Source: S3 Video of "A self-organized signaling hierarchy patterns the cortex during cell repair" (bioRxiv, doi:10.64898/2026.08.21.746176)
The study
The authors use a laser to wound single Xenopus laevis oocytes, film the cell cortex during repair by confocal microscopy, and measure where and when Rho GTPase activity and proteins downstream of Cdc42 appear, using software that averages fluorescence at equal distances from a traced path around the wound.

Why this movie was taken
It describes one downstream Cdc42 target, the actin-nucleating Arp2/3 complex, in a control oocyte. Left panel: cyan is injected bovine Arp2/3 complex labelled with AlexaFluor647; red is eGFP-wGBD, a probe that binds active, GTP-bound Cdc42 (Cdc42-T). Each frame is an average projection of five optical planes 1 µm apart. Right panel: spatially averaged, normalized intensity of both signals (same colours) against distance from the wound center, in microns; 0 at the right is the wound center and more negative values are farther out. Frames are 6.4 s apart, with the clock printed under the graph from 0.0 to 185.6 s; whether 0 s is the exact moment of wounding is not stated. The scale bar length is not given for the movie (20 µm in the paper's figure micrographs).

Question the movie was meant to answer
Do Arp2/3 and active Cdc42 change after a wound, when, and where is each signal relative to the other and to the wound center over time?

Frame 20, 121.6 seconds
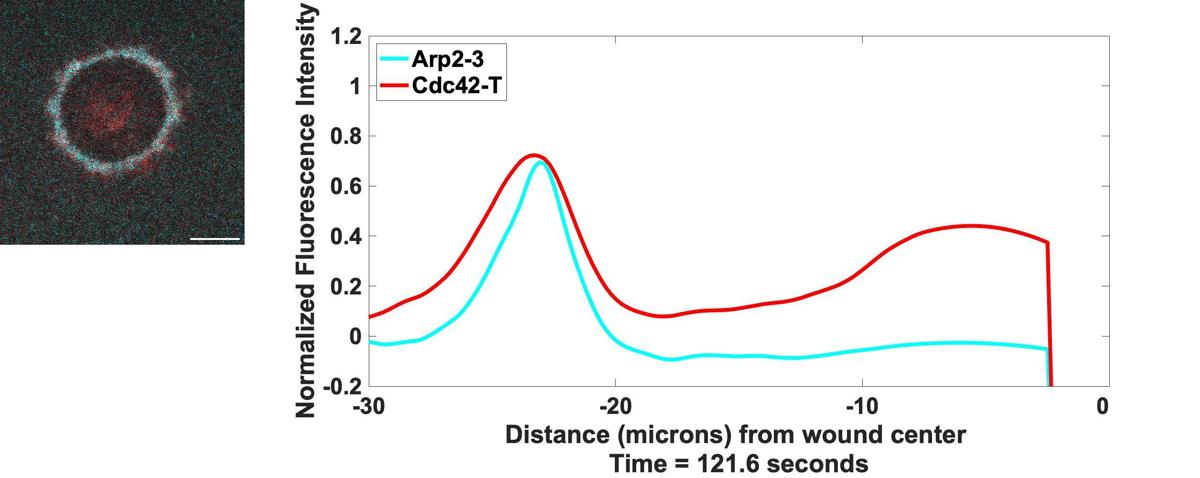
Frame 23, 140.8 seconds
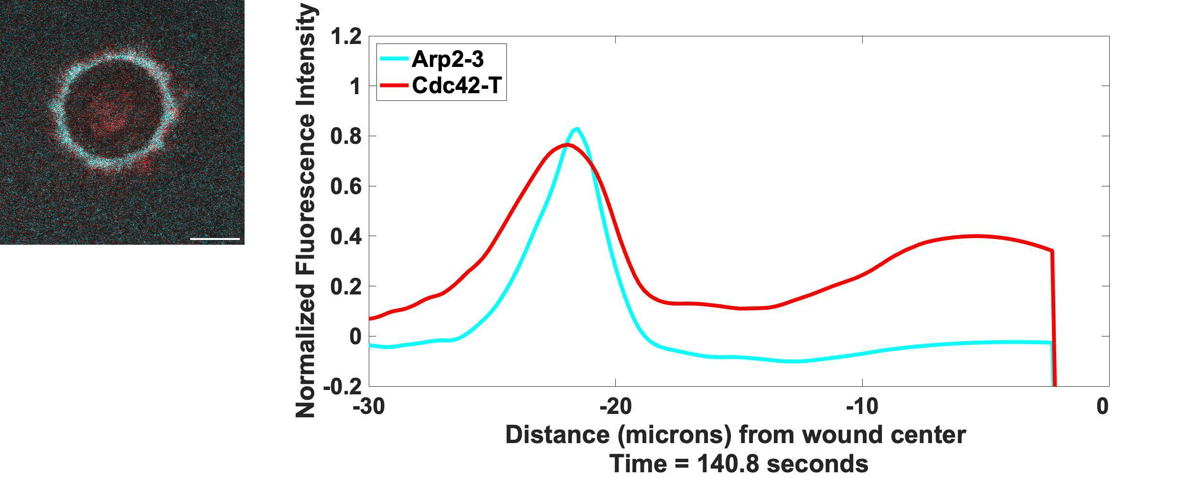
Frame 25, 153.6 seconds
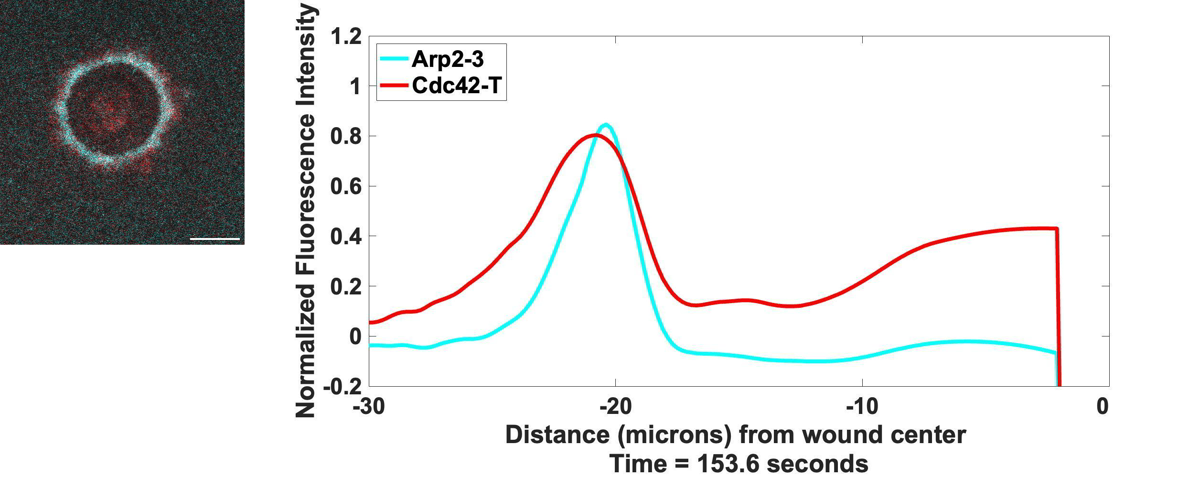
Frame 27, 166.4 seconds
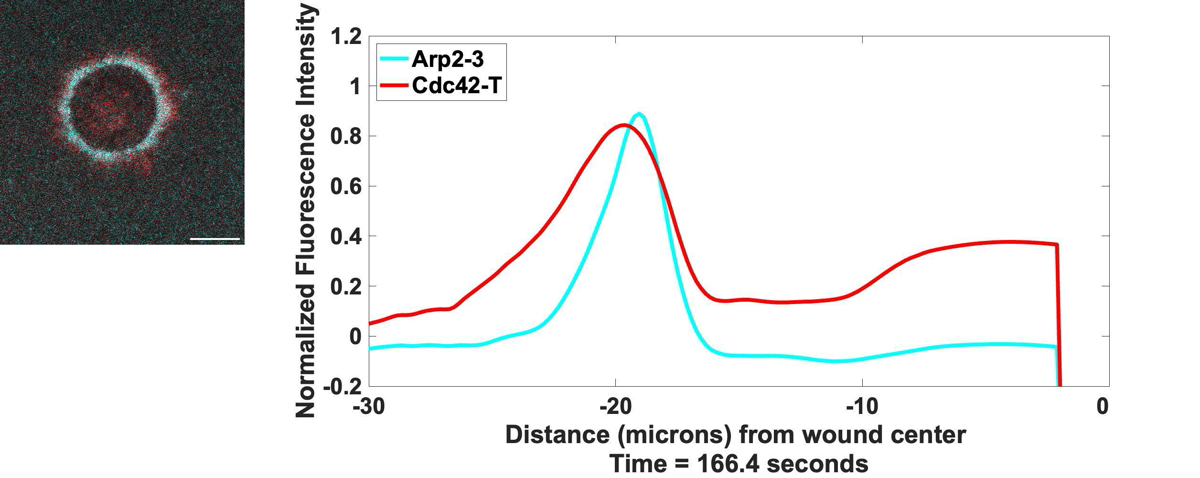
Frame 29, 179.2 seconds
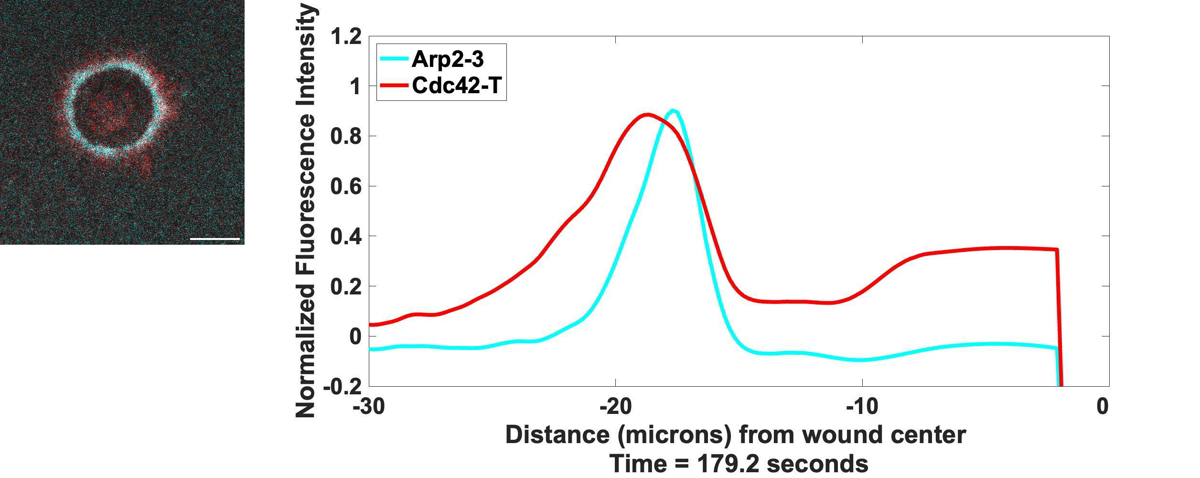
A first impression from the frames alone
Arp2/3 moves ahead of its presumed upstream activator as closure speeds up. Seen: the peaks coincide near 96 s. Arp2/3 then shifts toward the wound by about 0.2-0.3 µm at 121.6 s, 0.4 µm at 140.8 s, 0.6 µm at 166.4 s and 1 µm at 179-186 s, while ring speed rises from about 0.04 to 0.1 µm/s. Inference: in a simple inward-moving wave with delayed effector assembly, Arp2/3 should trail Cdc42-GTP, but here it leads. A front-biased activator, filament transport, or Cdc42-GTP that outlives its ability to hold Arp2/3 could explain this. If the channels are recorded one after the other, motion within a 6.4 s cycle could give at most about 0.6-0.7 µm of false offset, so it could explain the early offset but not easily the full 1 µm. Caution: the wGBD peak is flat-topped in the last two frames, so its exact maximum is soft.

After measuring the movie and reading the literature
Arp2/3 settles at the Cdc42 ring's front
As a wounded frog egg closes, the peak of the actin-nucleating Arp2/3 complex shifts to the front part of the wider ring of active Cdc42, which is real in this movie but already a headline result of the source paper.

When a frog oocyte is wounded, active Cdc42 forms a ring that closes on the hole. Arp2/3 acts downstream, so a simple moving wave with delayed assembly should leave Arp2/3 trailing. The first reader saw it shift toward the wound instead and linked this to faster closure.

The tests that would settle the cause could not be run: channel order, beads, and Rho suppression with Arp2/3. What follows is one Arp2/3 wound plus the paper's own counts.

The shift is real. The plotted peaks coincide at 96 s and separate by 0.26 µm at 121.6 s, 0.39 at 140.8 s, 0.61 at 166.4 s and about 0.9 at the end, with one dip at 147 s. In the micrograph the mean sector centroid offset goes from -0.02 to 0.83 µm. Centroids are positive in 8 of 8 sectors in the four last frames sampled, although single-sector peaks are noisier.

Two parts of the interpretation need correcting. First, Arp2/3 does not run ahead of the Cdc42 zone here: the fronts match within 0.04 µm or Arp2/3 is slightly behind. From 96 to 185.6 s the inner-edge offset changes 0.37 µm and the outer 1.95 µm, because the Cdc42 zone widens backward while Arp2/3 stays near 3 µm. This fits active Cdc42, or its probe, persisting at the rear without Arp2/3. It does not generalise simply: cofilin and p190 also narrow and do extend beyond the Cdc42 front, and cortactin's two edges change similarly.

Second, speed is not a general driver. Offset rises with speed in 2 of 4 front-target movies, is unrelated in 1 and opposite in 1, but rises with time in all 4. A 6.4 s scan lag would cover most of the late peak offset taken alone, yet not unequal edge shifts or cortactin's behaviour.

Forward shifts recur in 3 of 3 other front-target movies. Toca-1 starts at the back as the paper says, but drifts forward relative to the probe in its movie.

The finding is the source paper's own: abstract, Results, Fig 4A-D (this very movie, n=17 cells), S4B-C, Fig 8A (mean 0.63 µm) and the movie legend. The authors attribute polarization to the boundary with the Rho zone; Rho suppression removes it for cortactin and p190, not shown for Arp2/3. Pak2-versus-cofilin imaging argues against a pure probe artefact.

Left over is the rear-edge contribution, clear in one wound and opposed by the paper's mean width plateau (Fig 1I). Measuring both edges across the existing 17 cells, with simultaneous acquisition and a second Cdc42 effector, would decide it.

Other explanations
1. Sequential channel scanning while the ring moves: about 7% as the main cause; a partial contribution cannot be excluded. For: a constant delay of 5.9-6.7 s fits this movie with rms 0.20-0.23 µm, and subtracting a full 6.4 s lag leaves only 0.14-0.41 µm in the last three frames; Methods give no channel order. Against: a delay should shift both edges alike, but they moved 0.37 and 1.95 µm; the offset is near zero at 96-109 s although the ring already moves; the last three frames need about 9 s, more than a frame; cortactin's offset rises as speed falls and would need 12-19 s late.

2. Chromatic or registration error: about 3%. For: no bead check found. Against: the offset develops from zero and is on all sides; a magnification error should shrink, not grow, as the ring closes (inference). mRFP/eGFP-wGBD coincide (Fig 1C, n=11), but that does not test Alexa647.

3. wGBD probe artefact, such as a lingering tail: about 15% as a contributor. For: the growth is mostly at the rear, and Toca-1 also drifts forward relative to wGBD. Against: cofilin is in front of Pak2 without wGBD (S4L', one micrograph); N-WASP and Pak2 stay nearly centred (S3B,E, n=14 and 15).

4. Inward transport of branched actin: about 20% as a contributor. Untested; no F-actin marker.

5. Delayed assembly behind a moving wave: predicts Arp2/3 trailing, the wrong sign for frames 19-30.

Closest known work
The source preprint (text opened) is the same result; left over is only the unequal edge shift in single movies. Nearest other paper opened: PMC11378572 (passages read), where in mast-cell cortical waves Arp2/3 recruitment is delayed relative to formins and antagonizes active Cdc42; same players, but a delay rather than a front-shifted band, and no wound. PMC9564287 (passages read): Dictyostelium wounds recruit WASP and Arp3 before actin; timing only, in an organism without Cdc42 or Rho. PMC3762189 (abstract only): cortactin displaces N-WASP from nascent branches; a possible basis for separating them, no wound. Burkel 2012, Moe 2021 and Vaughan 2011 are cited by the source; searches for the first two did not return them and none was opened, so they remain unchecked.

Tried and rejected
Constant delay: fits the peak positions of this movie tolerably (5.9-6.7 s), rejected as main cause on the edges and on cortactin. Closure speed as a general driver: 2 of 4 movies agree, 1 shows nothing, 1 is opposite. Irregular ring or one-sided bias: rejected by eight sectors, which also find the near-zero case at 96 s. My first wording that Arp2/3 'never' extends beyond the Cdc42-T front was narrowed: with a local baseline the edges are equal late, and other effectors do extend beyond. Early cofilin widths (before about 110 s) discarded because high background makes half-maxima meaningless; Toca-1 after 130 s not relied on because the ring is nearly closed.

